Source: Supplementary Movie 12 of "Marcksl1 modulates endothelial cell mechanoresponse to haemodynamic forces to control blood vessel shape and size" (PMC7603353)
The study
The authors image blood vessels in living, anaesthetised zebrafish embryos and change the levels of actin-binding proteins in endothelial cells, to test how the actin cytoskeleton at the cell cortex affects vessel shape and size.

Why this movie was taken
Fascin1a is an actin-bundling protein. It is overexpressed in a mosaic manner, only in endothelial cells, from a Fascin1a-T2A-mKate2-CAAX construct. Expressing cells are magenta (mKate2-CAAX labels membrane); wild-type endothelial cells in the same embryo are green and serve as the internal control. The green reporter is not named in the available text (possibly Lifeact-EGFP, an actin marker). The embryo is about 30 hpf at the start; trunk vessels are filmed, including the dorsal longitudinal anastomotic vessel. Left panel: merge. Right panel: one channel in inverted grey, apparently the magenta one. The clock is hours:minutes, 00:00 to 13:52, about 8 min per frame. Scale bar 10 µm.

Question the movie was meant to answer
How do the shape and membrane of endothelial cells with extra Fascin1a behave over time, compared with wild-type neighbours, as the vessels develop?

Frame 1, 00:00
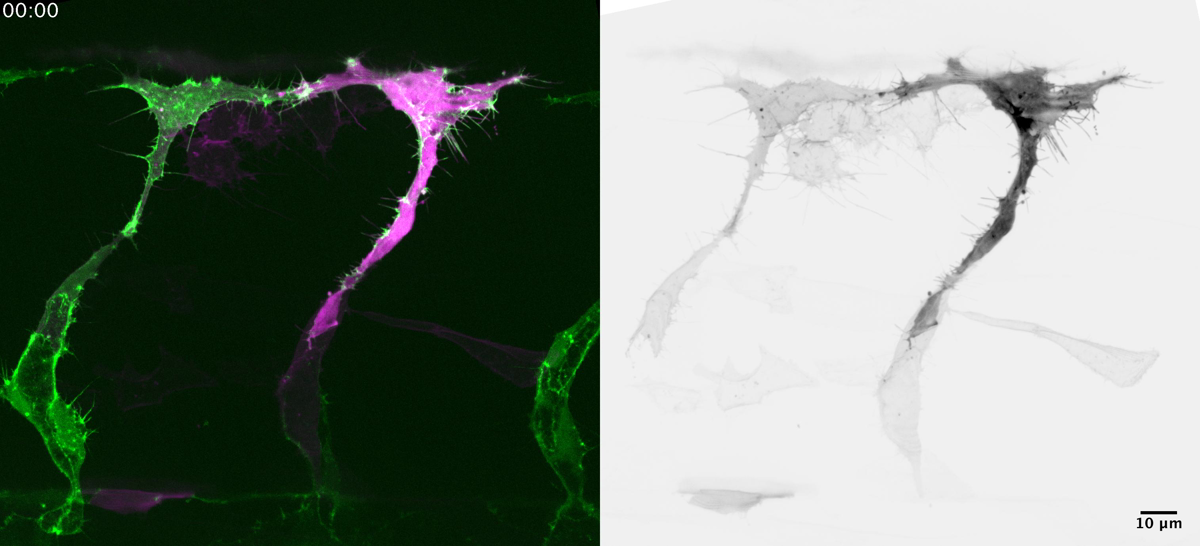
Intersegmental vessels climb between the somites from the axial vessels, and at the top each tip cell branches along the body axis to meet its neighbours, building the dorsal longitudinal anastomotic vessel (DLAV). Tip cells explore with filopodia, whose parallel actin filaments are normally cross-linked by fascin. As is known from other work, the joined sprouts then open lumens and carry flow, which loads the endothelial cortex. Extra Fascin1a therefore tests whether more filament bundling changes protrusion or the cell's ability to hold its shape under that load. Because T2A releases mKate2-CAAX as a separate protein, the signal marks expressing cells and their membranes, not where Fascin1a sits.

The network is still being assembled. A strongly expressing cell, or possibly more than one, spans the dorsal half of one sprout and its branch. One arm already touches the neighbouring sprout's branch, where both bristle with filopodia; the other ends free, still searching for a partner. The green reporter concentrates in filopodia and cortical patches, as an actin marker would. Both sprouts carry filopodia, so protrusion alone does not yet set the expressing cell apart. The neighbour's upper cell carries about a quarter of the strong cell's mKate2 signal, whereas its lower cell and the third sprout, similarly bright in the reporter, carry almost none. It is therefore a low expresser rather than bleed-through, and those mKate2-free cells are the true wild-type reference. The thin mid-sprout stalks suggest that lumens are not yet open there.

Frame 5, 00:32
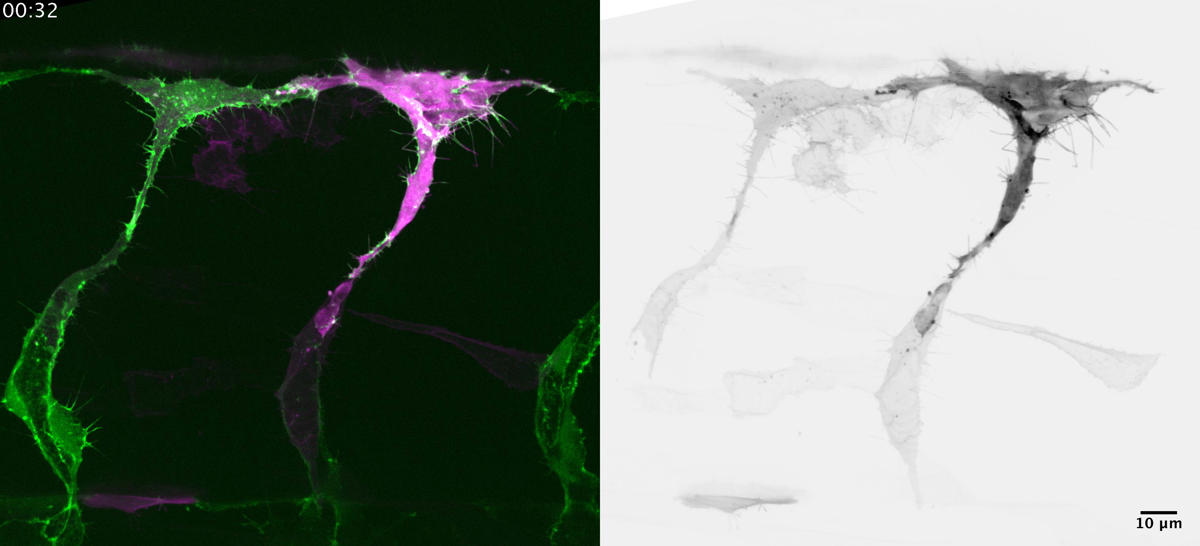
The sprouts are closing gaps in the DLAV, and the expressing cell's mass is shifting dorsally. Where its arm meets the neighbour's, the spiky contact of the first 10 minutes gives way to a short overlap outlined by the green reporter. Filopodial touch is probably maturing into a junction, although no junction marker is present to confirm it. The neighbour's opposite arm has closed the visible gap to the next sprout over the second half of the interval. The expressing cell's free arm lengthened early, then wavered, and now ends close to another sprout's branch without clear fusion.

Meanwhile the expressing cell's dorsal part spreads along the axis, and its mid-stalk narrows to a thin, filopodia-bearing thread, leaving a ventral tail behind. Cytoplasm is probably being drawn dorsally under tension, as in migrating tip cells. Extra Fascin1a therefore does not lock cell shape or prevent contact. The neighbour's stalk is also thin, so this thinning cannot yet be attributed to Fascin1a.

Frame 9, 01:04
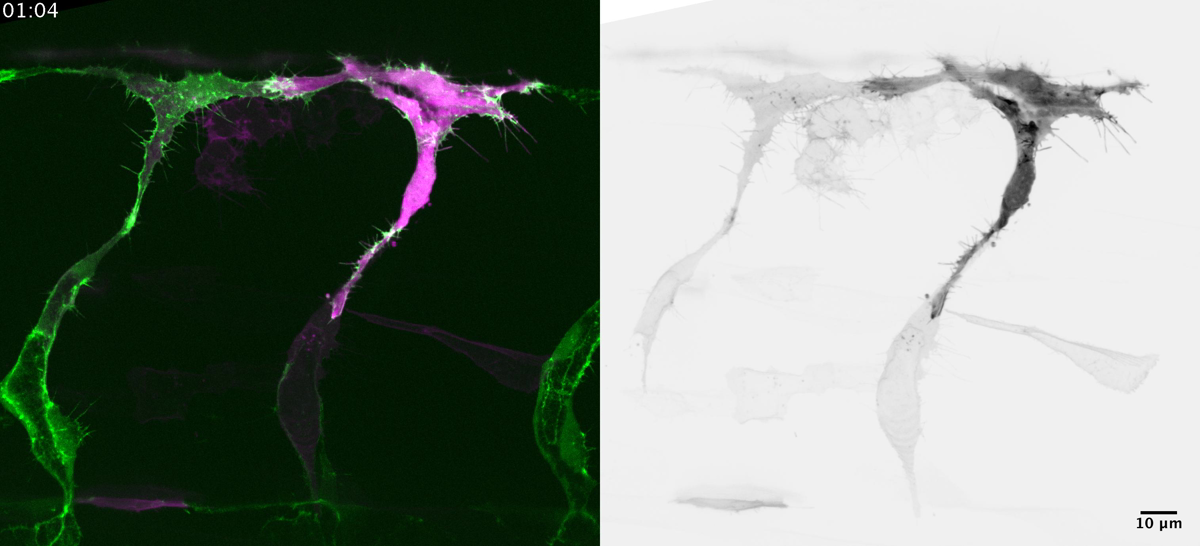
The expressing cell is pulling in its rear while its dorsal part remodels. Its ventral tail, a spread foot at 00:32, collapsed within about 8 minutes into a narrow, actin-rich tip, then retreated only a few micrometres more. The tip still overlaps the weakly labelled cell below, so the sprout probably stays continuous through their contact. This fits a trailing edge losing adhesion and contracting, and extra Fascin1a does not prevent it.

Dorsally, small openings appear by 00:48 and lengthen by 01:04 into a slit, separating an axial strand from one linking the stalk to the joined arm. The slit could be a gap between two expressing cells, a thinning within one cell, or an early lumen; without a junction or lumen marker these cannot be separated.

The overlap with the neighbour is now a broader, actin-rich patch, consistent with a strengthening contact. The free arm's slender tip has broadened and shortened slightly, still with filopodia and no clear fusion. The neighbour's stalk changes little.

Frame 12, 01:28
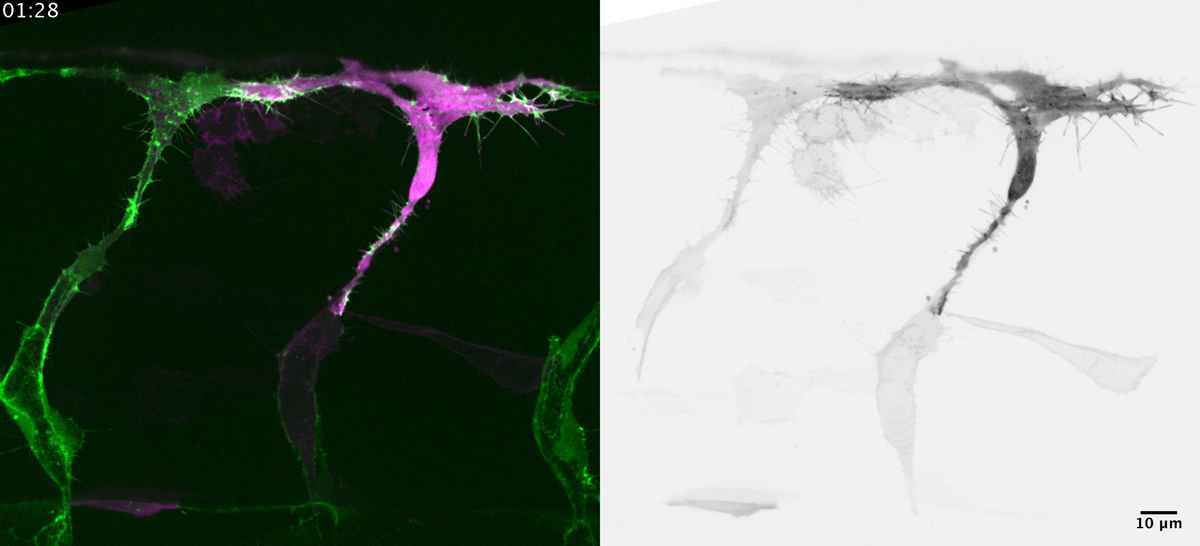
The expressing cell is extending along the DLAV in both directions while its rear stays tethered. Its joined arm slides about 10 µm further over the neighbour, still bordered by the actin-rich signal, so the contact is lengthening from a patch into an overlap. The free arm splits into two prongs by 01:12. They lengthen, and by 01:28 a lattice of actin-rich strands links them as they reach the next sprout's branch. Filopodia are probably cross-linking or fusing into a broader front, though contact with that branch is not proof of a junction.

The stalk's thick, rounded part, probably holding the nucleus, moves dorsally by several micrometres, while the tail tip barely moves. The filopodia-bearing thread lengthens, which supports pulling from the front against a rear anchor.

The dorsal slit closes from its lower end by 01:12, leaving a small hole that changes shape; such remodelling argues against a stable lumen. The neighbour's stalk also bears filopodia, so fine protrusions there are not unique to extra Fascin1a.

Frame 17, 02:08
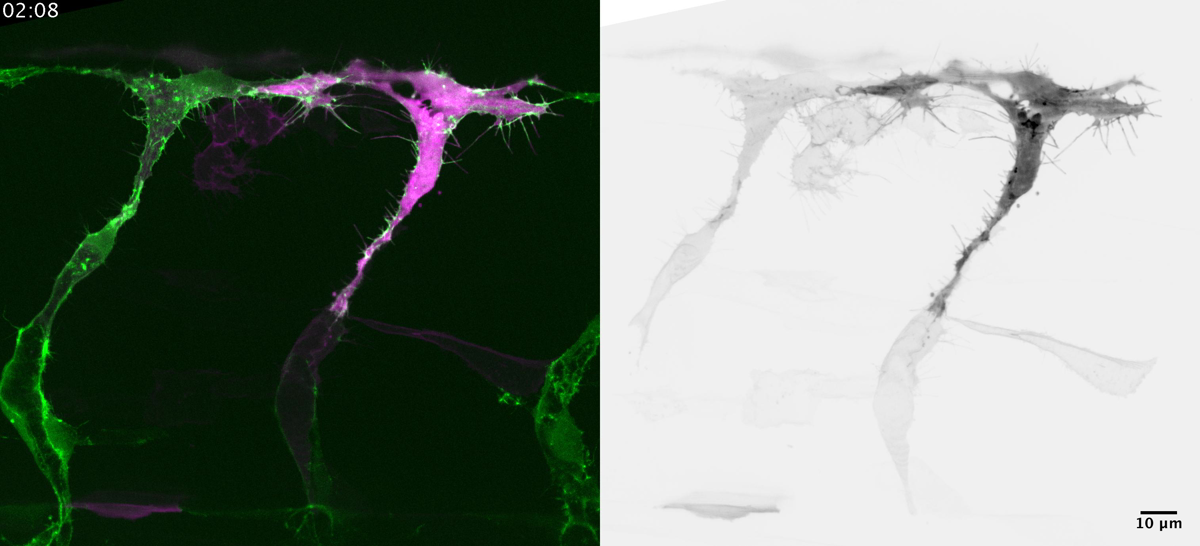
The expressing cell has stopped extending along the DLAV and is putting its actin into filopodia. Its joined arm no longer advances over the neighbour. From 01:52 the arm's ventral edge sends out a fan of long filopodia, some curved and well over 10 µm long by 02:08. The stalk's filopodia also lengthen, and look longer than those on the neighbour's stalk. This would fit extra fascin stiffening and prolonging actin bundles, but strong mKate2 also makes fine protrusions easier to see.

The free arm's lattice breaks up by about 01:44, leaving two prongs that draw back a few micrometres. My suggestion that its strands were merging into a stable front now looks wrong.

In the stalk, the thick part spreads ventrally into a tapered, briefly ragged shape while the tail tip stays put, so the dorsal pull has probably eased. At the stalk's top, small holes and folded, mKate2-rich membrane keep changing, suggesting ruffling or shifting overlaps rather than a stable lumen. The neighbour's stalk bulge shifts dorsally by several micrometres.

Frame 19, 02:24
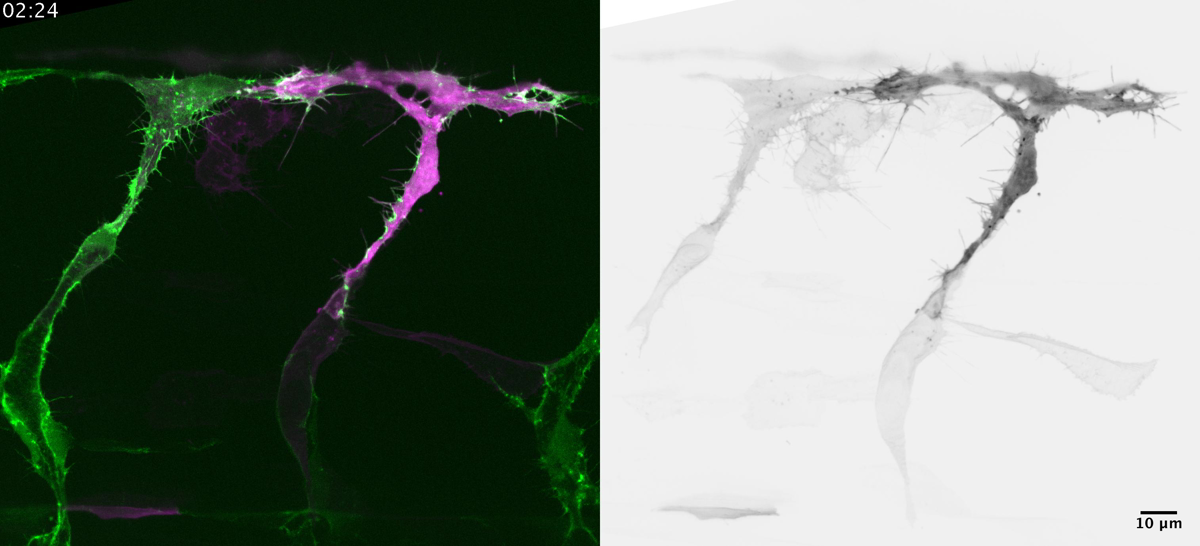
The expressing cell is rapidly turning over its protrusions, advancing at one end while drawing back at the other. The joined arm's long, curved filopodia largely disappear by 02:16, and straighter ones project from its end by 02:24. The bundles are therefore not held for long, which weakens my suggestion that extra fascin prolongs them. In the last 8 minutes the arm's strong mKate2 signal condenses several micrometres back from the neighbour, leaving a beaded strand, probably membrane still tethered at the contact.

The free arm instead gains several micrometres. Its prongs converge and actin-rich bridges rebuild a small lattice at the tip, so bridging recurs there rather than having failed outright.

At the stalk top, the folded membrane smooths and the holes reshape again, while the neck below narrows. Ventrally, the tail's strong signal withdraws dorsally from a faint, actin-edged sleeve. This may be a thinned, still-attached rear or the underlying cell's exposed end. The neighbour's overall shape changes little.

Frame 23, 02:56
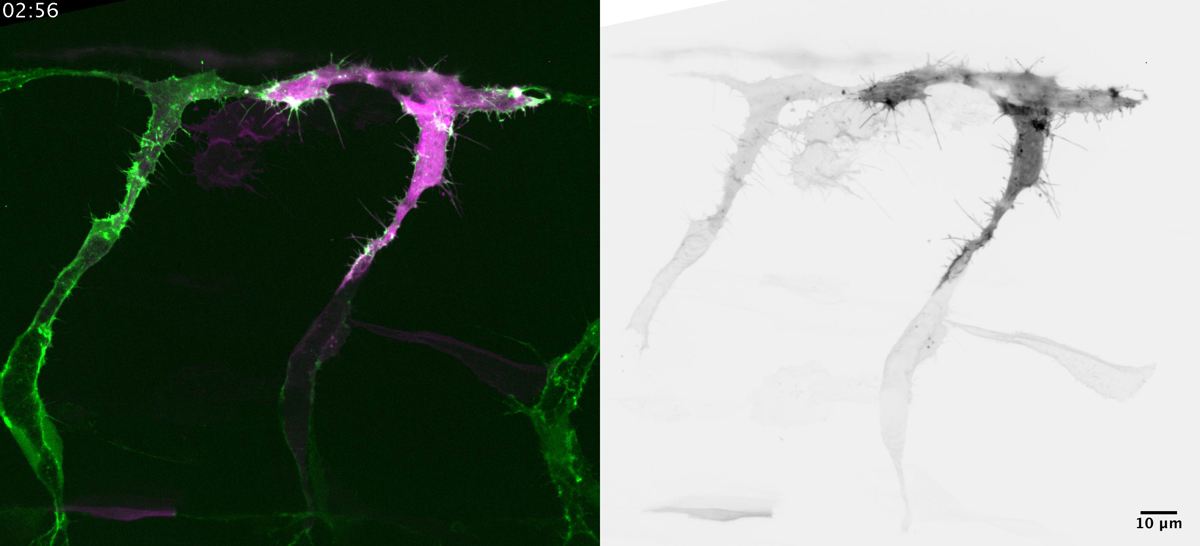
The expressing cell is now hauling in its rear and packing its contents dorsally. The faint ventral sleeve narrows and withdraws by several micrometres as the weakly labelled cell's upper end reaches up to meet it. The sleeve was therefore probably the expressing cell's thinned rear, and the sprout stays continuous. The stalk's thick part thickens and its narrow neck fills out.

At the stalk top, a smooth, rounded, mKate2-rich bulge stands out from 02:32 to 02:48 and is replaced by an actin-rich patch at 02:56. This resembles a bleb inflated by contractile pressure and then retrieved by actin, though it lasts long for a single bleb and similar smooth folds had sat there since about 02:00. The sharp brightness step against the dimmer axial strand supports two overlapping expressing cells.

The free arm withdraws several micrometres, mostly after 02:40, while long ventral filopodia near its base come and go within roughly 8–16 minutes. The joined arm holds its contact. The low-expressing neighbour's broad, webbed branch point also narrows. At 02:56 an mKate2-free cell of the third sprout extends a process of about 24 µm, so neither remodelling nor long protrusion is confined to cells with much extra Fascin1a.

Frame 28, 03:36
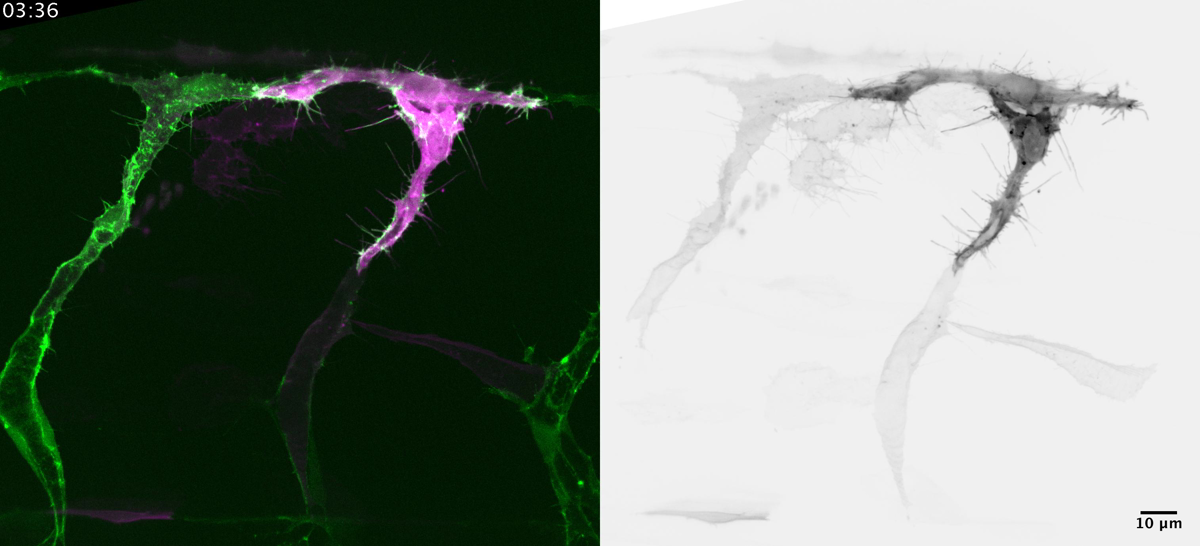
The expressing cell is shortening its rear and gathering its body beneath the DLAV. Its tail withdraws several micrometres by 03:12, mostly in the first 8 minutes, then holds against the weakly labelled cell, so the sprout stays continuous. The stalk's thick part first becomes blocky, then tapers into a wedge as its lower edge creeps dorsally. By 03:36 a smooth oval, probably the nucleus, sits within it. The thread below fills out, with a dimmer core between membrane-rich edges, which could be an early lumen or simply two outlined surfaces.

At the stalk top, openings multiply and widen into a slit beneath the dimmer axial strand. This fits gaps between overlapping cells, though a junction marker would be needed to show it.

Straight filopodia up to about 20 µm keep appearing and vanishing there, while the low-expressing neighbour's stay shorter. The mKate2-free third sprout had just made one at least as long, so this length lies within the range of wild-type cells here and need not reflect extra fascin. The free arm's lattice resolves into a tapered, spiky tip without net advance, and the joined arm keeps its contact.

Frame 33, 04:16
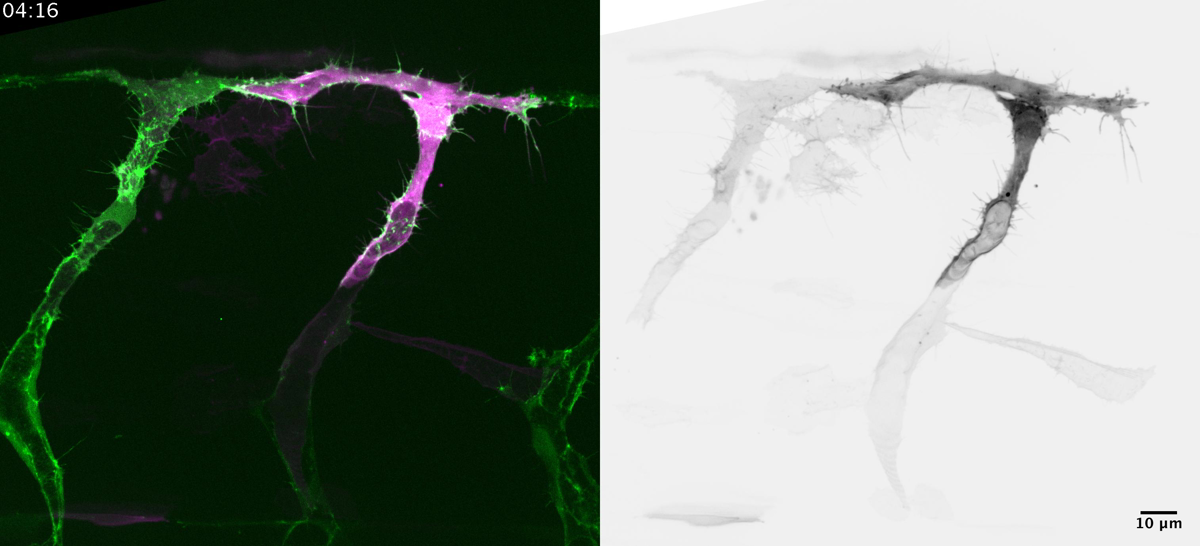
The expressing cell has stopped hauling in its rear and is reopening its ventral stalk. The tail re-extends about 5 µm over the weakly labelled cell, almost all by 03:44, then roughly holds. From 04:00 a slit-like dim core lengthens and widens, and by 04:16 it is a rounded-ended, membrane-outlined compartment dotted with actin, while the stalk's filopodia shorten. This strengthens the early-lumen reading: fluid pressure from below could be inflating the stalk. A displaced nucleus or thinly spread cell body remains possible without a lumen or flow marker. The stalk above narrows into a neck, so cell contents may also have shifted ventrally.

At the stalk top, the slit largely closes by 03:52, leaving a small hole later. A scalloped, actin-rich edge bounds the brightest membrane, supporting overlapping expressing cells there.

The joined arm gains several micrometres over the neighbour, mostly after 04:00. The free arm makes no clear net advance, but its tip becomes an actin-rich tuft with filopodia up to about 20 µm. Long protrusions thus persist at the DLAV while the stalk smooths.

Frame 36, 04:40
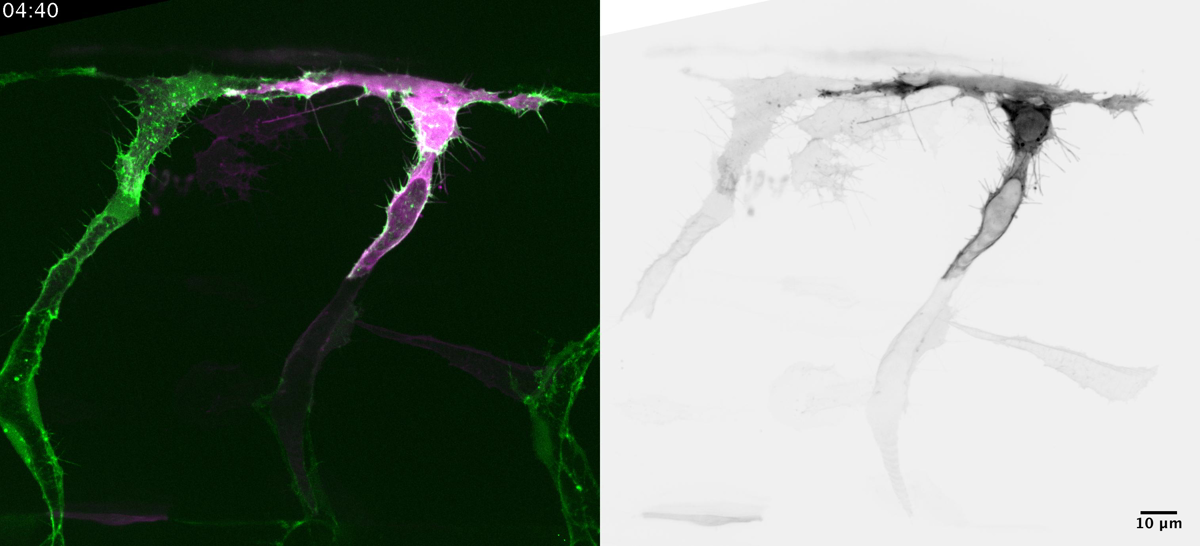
The stalk compartment is extending dorsally while the mKate2-rich mass at the stalk top spreads down to meet it. The compartment's rounded upper end climbs about 6 µm, mostly after 04:24, and its outline smooths into a spindle, while the tail tip holds and then retreats slightly. The neck between the two shrinks by about half. A lumen expanding up the sprout would fit, but so would a nucleus moving within a second cell. From 04:24 the brighter mass shows its own round profile, probably a nucleus, which strengthens the case for two overlapping expressing cells.

Filopodia gather around the descending mass, while those on the stalk stay short. At the joined arm's base, a process of about 12 µm at 04:32 is followed at 04:40 by a straight one of about 30 µm, somewhat longer than the 24 µm that an mKate2-free cell reached at 02:56. Strong actin bundling would suit it, but its outer part carries little green reporter, so a membrane tether is possible. The free arm loses its long filopodia by 04:32, without net advance. The next branch's mKate2-free cell now lies alongside its tip, so this end too is in contact.

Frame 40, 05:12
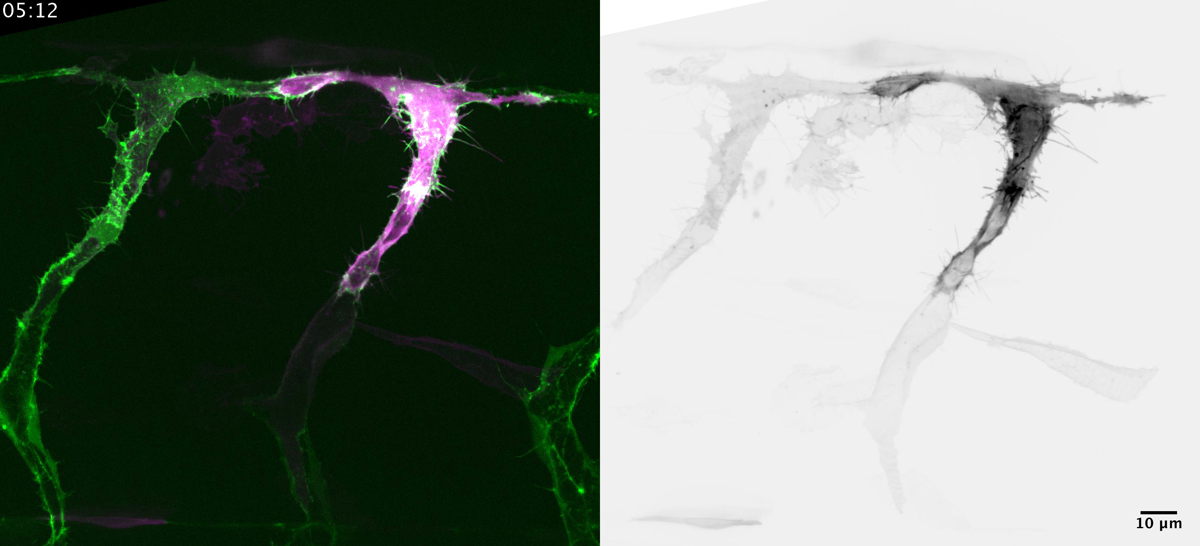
The brightest mKate2 cell is pushing ventrally along the sprout, while the dim compartment below it collapses. The bright mass advances about 10 µm from the stalk top. It first closes the neck, then sends membrane-rich strands along the compartment by 05:04. By 05:12 the compartment has become a narrow slit above and a small chamber below, joined by a waist. This weakens my reading of a lumen expanding upward, although early lumens can collapse. One overlapping cell crawling over and squeezing another fits at least as well. The tail pushes down several micrometres, mostly after 05:04, and stays against the weakly labelled cell.

The joined arm withdraws roughly 13 µm, mainly after 04:56, into a blunt, actin-bordered end. Paired actin-rich strands from the neighbour still meet it, so the overlap shortens without the contact breaking.

The 30 µm process disappears within 8 minutes, and a shorter one at 04:56 is also transient. The stalk, recently smooth, regrows filopodia. Extra fascin thus permits long protrusions but does not stabilise them. The free arm makes no net advance.

